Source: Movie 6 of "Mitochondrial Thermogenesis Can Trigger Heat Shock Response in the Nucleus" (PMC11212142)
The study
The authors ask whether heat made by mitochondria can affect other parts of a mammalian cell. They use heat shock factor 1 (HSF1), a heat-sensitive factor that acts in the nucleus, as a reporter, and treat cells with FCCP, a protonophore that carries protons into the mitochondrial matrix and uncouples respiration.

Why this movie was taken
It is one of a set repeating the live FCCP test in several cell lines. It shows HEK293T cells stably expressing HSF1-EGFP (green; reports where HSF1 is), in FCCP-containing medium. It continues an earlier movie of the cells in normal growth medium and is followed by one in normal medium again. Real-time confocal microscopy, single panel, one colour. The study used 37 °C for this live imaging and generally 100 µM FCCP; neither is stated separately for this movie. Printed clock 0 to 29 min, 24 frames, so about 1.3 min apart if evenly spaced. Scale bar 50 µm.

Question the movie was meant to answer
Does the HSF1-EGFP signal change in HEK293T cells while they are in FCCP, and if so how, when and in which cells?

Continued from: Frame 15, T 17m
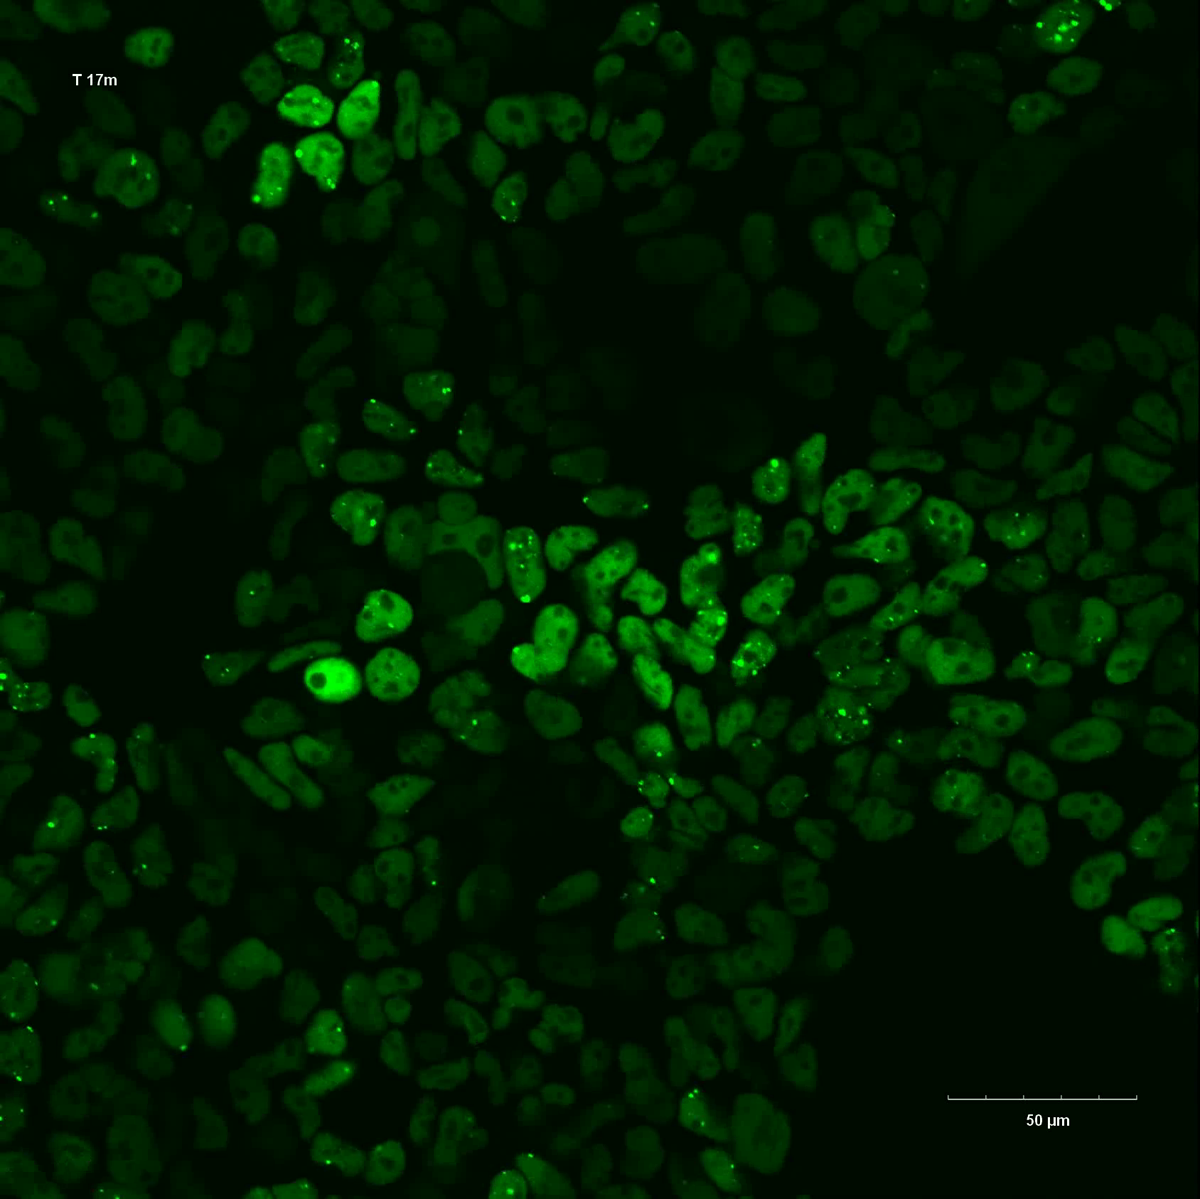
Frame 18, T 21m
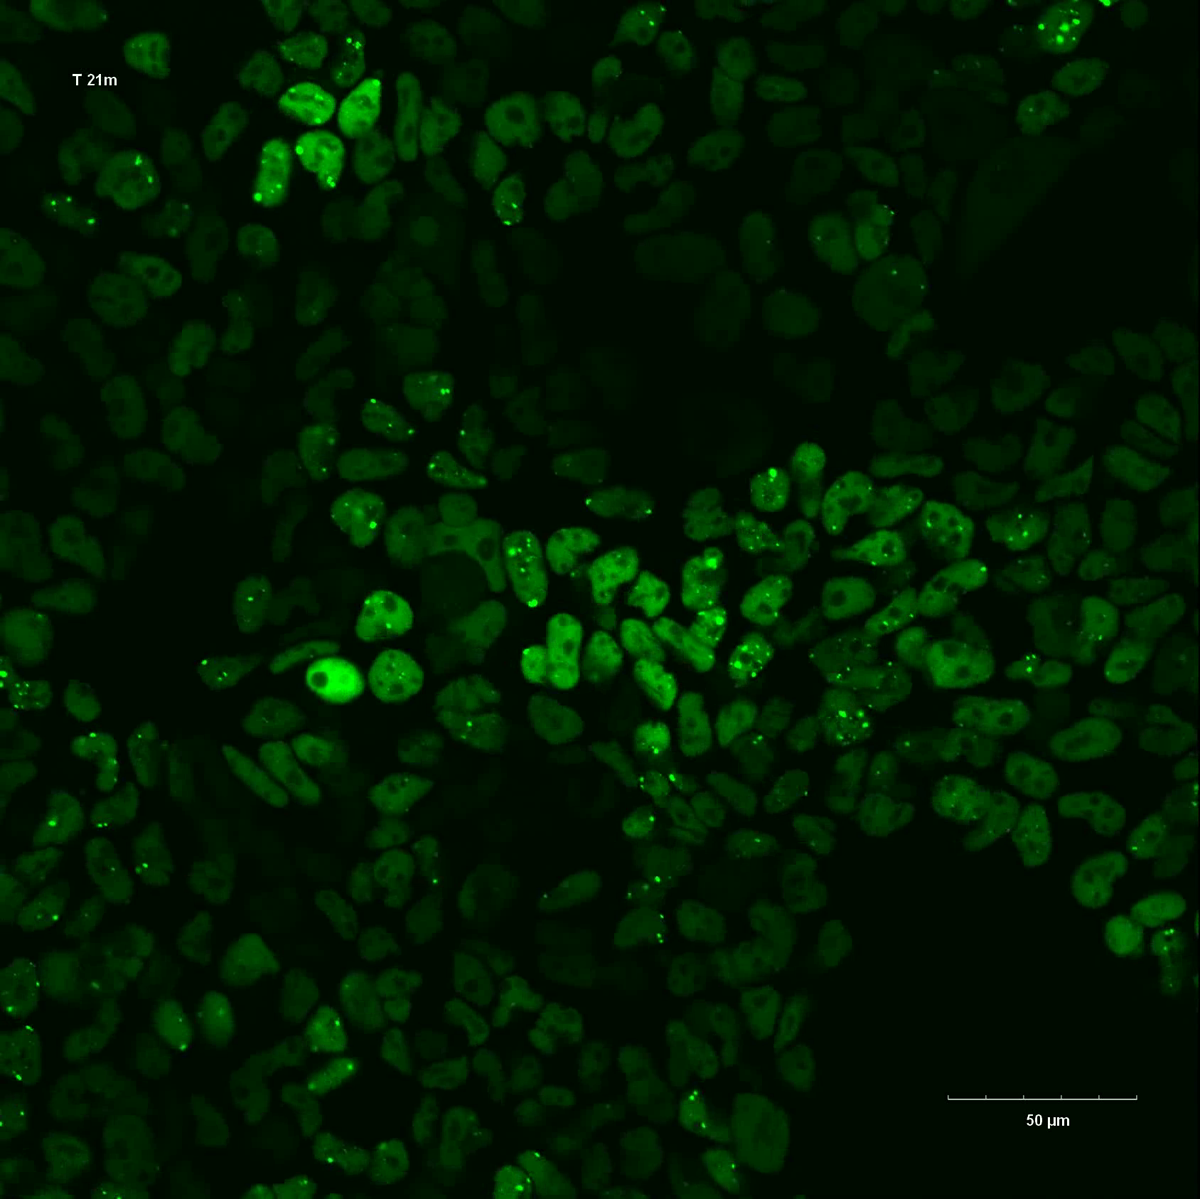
HSF1 activation keeps recruiting cells, though more slowly than before, while the oldest foci approach their full size. The share of nuclei with foci rises from about 21% to 26%, whereas foci present since 8 min gain only about 6% more signal in four minutes. The multi-focus nucleus beyond the central cluster and the elongated one at its edge hold their foci in nearly the same arrangement. The strong responder at the colony's far upper edge keeps its large, rounded foci in place, and its nucleoplasm, which dimmed steeply as those foci grew, now holds steady. Its accessible satellite sites may be nearly filled, or arrival and loss of HSF1 may have come into balance; the largest foci are at the display ceiling, so further brightening there could be missed. Additions continue elsewhere, including several specks in a nucleus at the lower border of the field and clearer foci in one below the cluster.

Most silent nuclei stay even, including the brightest. At the cluster's near edge two neighbouring nuclei that had pressed together move apart into an elongated nucleus and a smaller round one. The round one keeps a focus at its rim, while the elongated one shows at most faint specks, so contact does not equalise their responses. Slower recruitment suggests that the most sensitive cells have already crossed their threshold, leaving cells with probably greater chaperone reserve or less stress.

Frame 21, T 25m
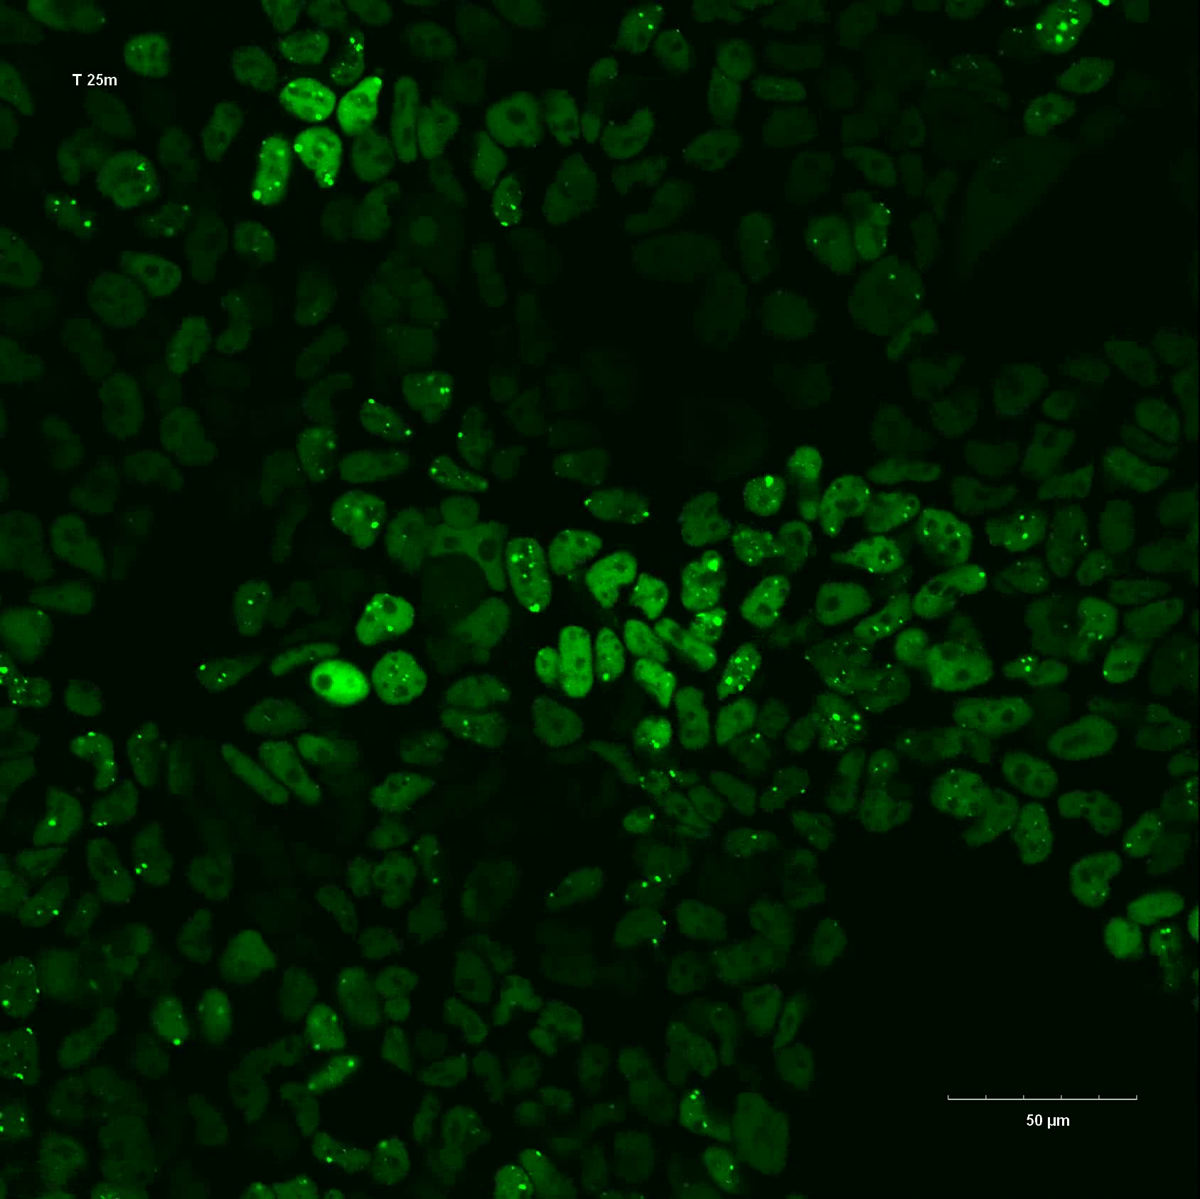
HSF1 activation still reaches new cells while the mature foci hold their size. The share of nuclei with foci rises from about 26% to 30%, a pace similar to the previous four minutes, but foci present since 8 min gain only about 5%. The elongated responder at the central cluster's edge keeps its large tip focus and row of smaller ones, and weak expressors below the cluster keep bright foci over a faint nucleoplasm. Nothing shows coordinated dispersal, so the stress probably persists. In other work, newly made HSP70 helps switch HSF1 off, but usually later than this.

Late changes are local. The round nucleus beside the brightest cell shows clearer internal specks, and the nucleus just above that cell has more distinct foci. A cluster nucleus that looked blurred at 21 min now has a focus at its lower tip, though it may simply have come into focus. A multi-focus nucleus at the cluster's far edge narrows while retaining bright foci, so its apparent regrouping could come from rotation or deformation rather than merging. The brightest nucleus still forms no clear foci.

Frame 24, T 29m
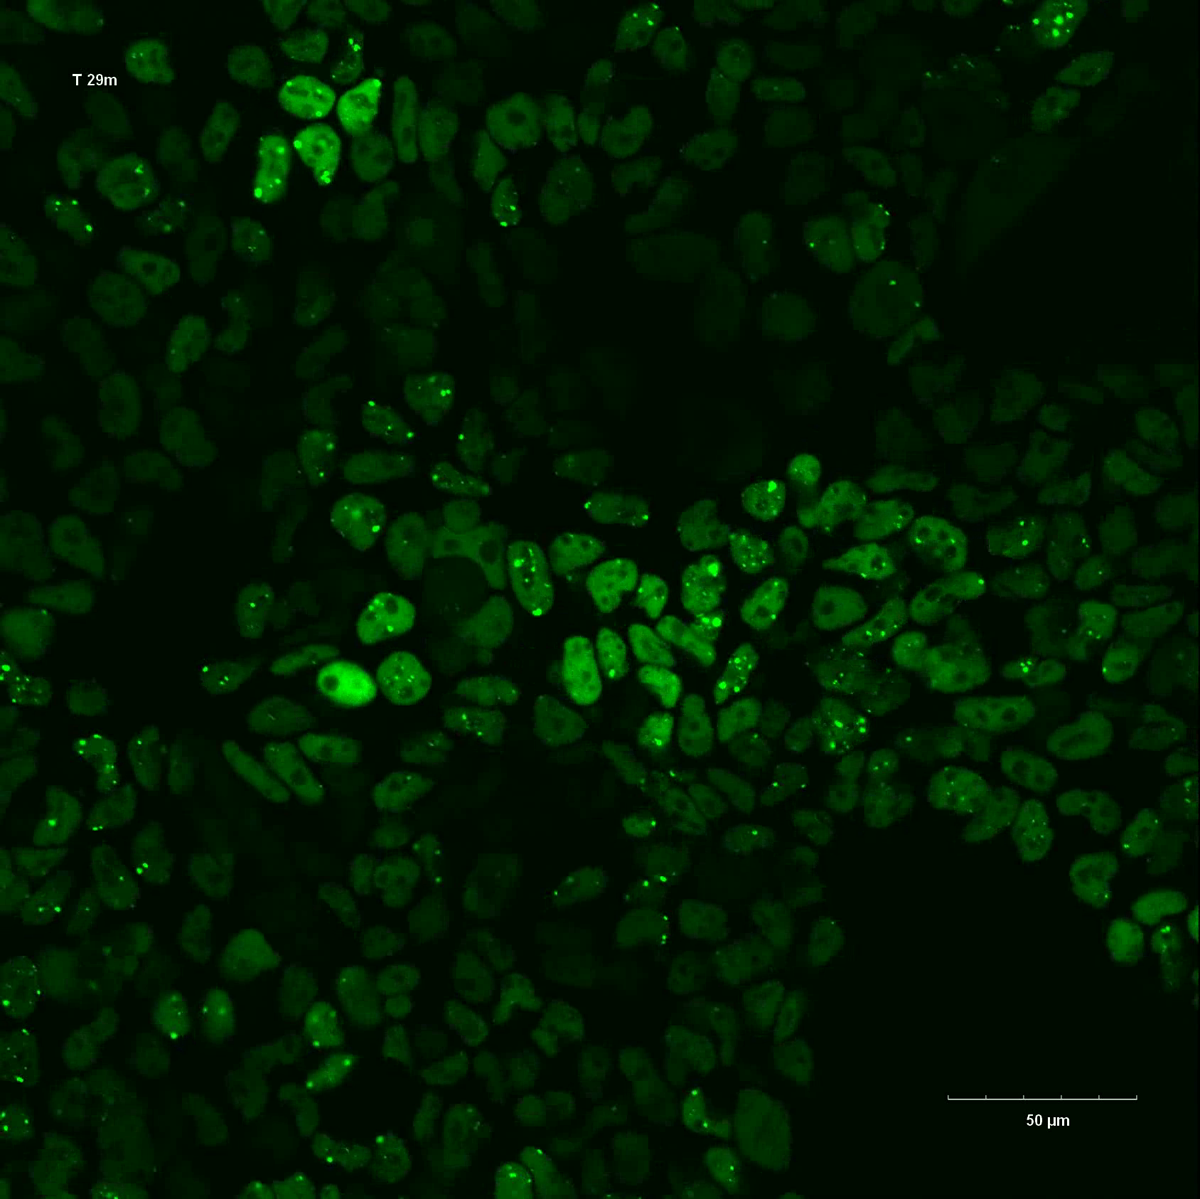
HSF1 remains engaged in the responding cells through the end of this FCCP exposure, with no coordinated release of foci, and new cells are still joining: the share of nuclei with foci rises from about 30% to about 36%. The elongated responder at the central cluster's edge keeps its large tip focus and internal row, and the dominant foci in its neighbours persist. Foci present since 8 min no longer grow, so assembly and loss are probably near balance at these older sites while younger ones still form. Strengthening is local: one cluster nucleus rounds up and shows more distinct foci, though rotation could expose them. The small round nucleus that had moved apart from its elongated neighbour fades progressively from view, probably by leaving the focal plane. The brightest nucleus, now dim enough to lie below the display ceiling, still forms no clear foci.

Overall, HSF1 condenses after a few minutes in a staggered subset of cells. Recruitment is fastest at about 10 to 15 min and then continues at a slower, fairly steady pace to the end, whereas the oldest foci stop growing at about 17 to 21 min. Expression varies widely among responders, with brighter nuclei more likely to respond. This shows redistribution within nuclei already containing HSF1, but cannot establish heat as the cause. The return to normal medium can test whether the foci reverse.

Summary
HSF1 is normally held inactive by chaperones. In other work, proteotoxic stress frees it to trimerise and gather on satellite III DNA as nuclear stress bodies (PMC3704536). FCCP uncouples respiration, which releases energy as heat but also lowers ATP and can acidify the cell.

Here HSF1-EGFP is already nuclear and diffuse at 0 min, and stays so through about 2 min. Faint specks appear in two nuclei near 3 min, and about 1% of nuclei carry foci by 6 min. The share then climbs to about 5% at 10 min, 15% at 13, 21% at 17, 26% at 21, 30% at 25 and 36% at 29. Recruitment is fastest at about 10 to 15 min and afterwards slower but steady, with no plateau. The oldest foci behave differently: they grow at persistent sites until about 17 min and then hold their size, as expected if anchored assemblies fill or reach balance. Foci do not disperse together, and most nuclei, including the brightest, remain without clear foci at 29 min.

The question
Yes, the HSF1-EGFP signal changes: in a subset of cells it redistributes from an even nucleoplasmic pool into bright foci, without visible nuclear import. The 0 min frame shows the even state, 6 min the first responders, 13 min wide recruitment, and 21 and 29 min persistent foci with continuing additions. Responders are scattered through the colony and include weak and strong expressors, but brighter nuclei respond more often: by 29 min about four in five bright nuclei have foci, against fewer than two in five of the dimmer ones, where small foci are also harder to see.

The movie answers how and when clearly, but which cells only partly, because one optical plane misses foci and nothing marks cell state. The preceding recording of this field, 29 min in normal medium, shows no foci, and in the recording after FCCP removal most foci fade within about an hour. This ties the foci to the FCCP medium, but without a temperature readout it cannot attribute them to heat rather than ATP loss or acidification. In yeast, acidification promotes the Hsf1 response to heat shock (PMC7449696).

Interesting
Neighbours in the same medium differ in onset, and the brightest nucleus never forms clear foci although bright nuclei as a class respond most. Other work reports that secondary stress bodies grow in number and intensity with HSF1 level (PMC7889540), so HSF1 abundance might add to chaperone reserve, mitochondrial load or cell cycle in setting thresholds. I am confident of the heterogeneity and fairly confident about the brightest cell, which is below the display ceiling by the end and still even in this plane. Z-stacks with membrane-potential, HSP70 and cell-cycle reporters would test this.

Foci in one nucleus differ in size, and larger ones keep their places. Old foci stop growing while other nuclei are still starting. Satellite III arrays might set their capacity; I am confident of the persistence, moderately sure of the size limit because the brightest foci reach the display ceiling, and unsure of the DNA identity. Satellite III FISH and FRAP would test anchoring and exchange.

The diffuse signal falls by about 15% in a typical nucleus, equally in cells with and without foci, and by about 12% in the same time in normal medium. Most of this dimming is therefore probably bleaching or another imaging effect rather than recruitment or acid quenching. One strong responder at the colony edge is different: its nucleoplasm loses about a third of its signal between 5 and 15 min, just as its large foci grow, and then levels off. There recruitment probably does drain the diffuse pool, although one plane cannot exclude focal drift. A nuclear EGFP control, a pH sensor and z-stacks would separate these causes.

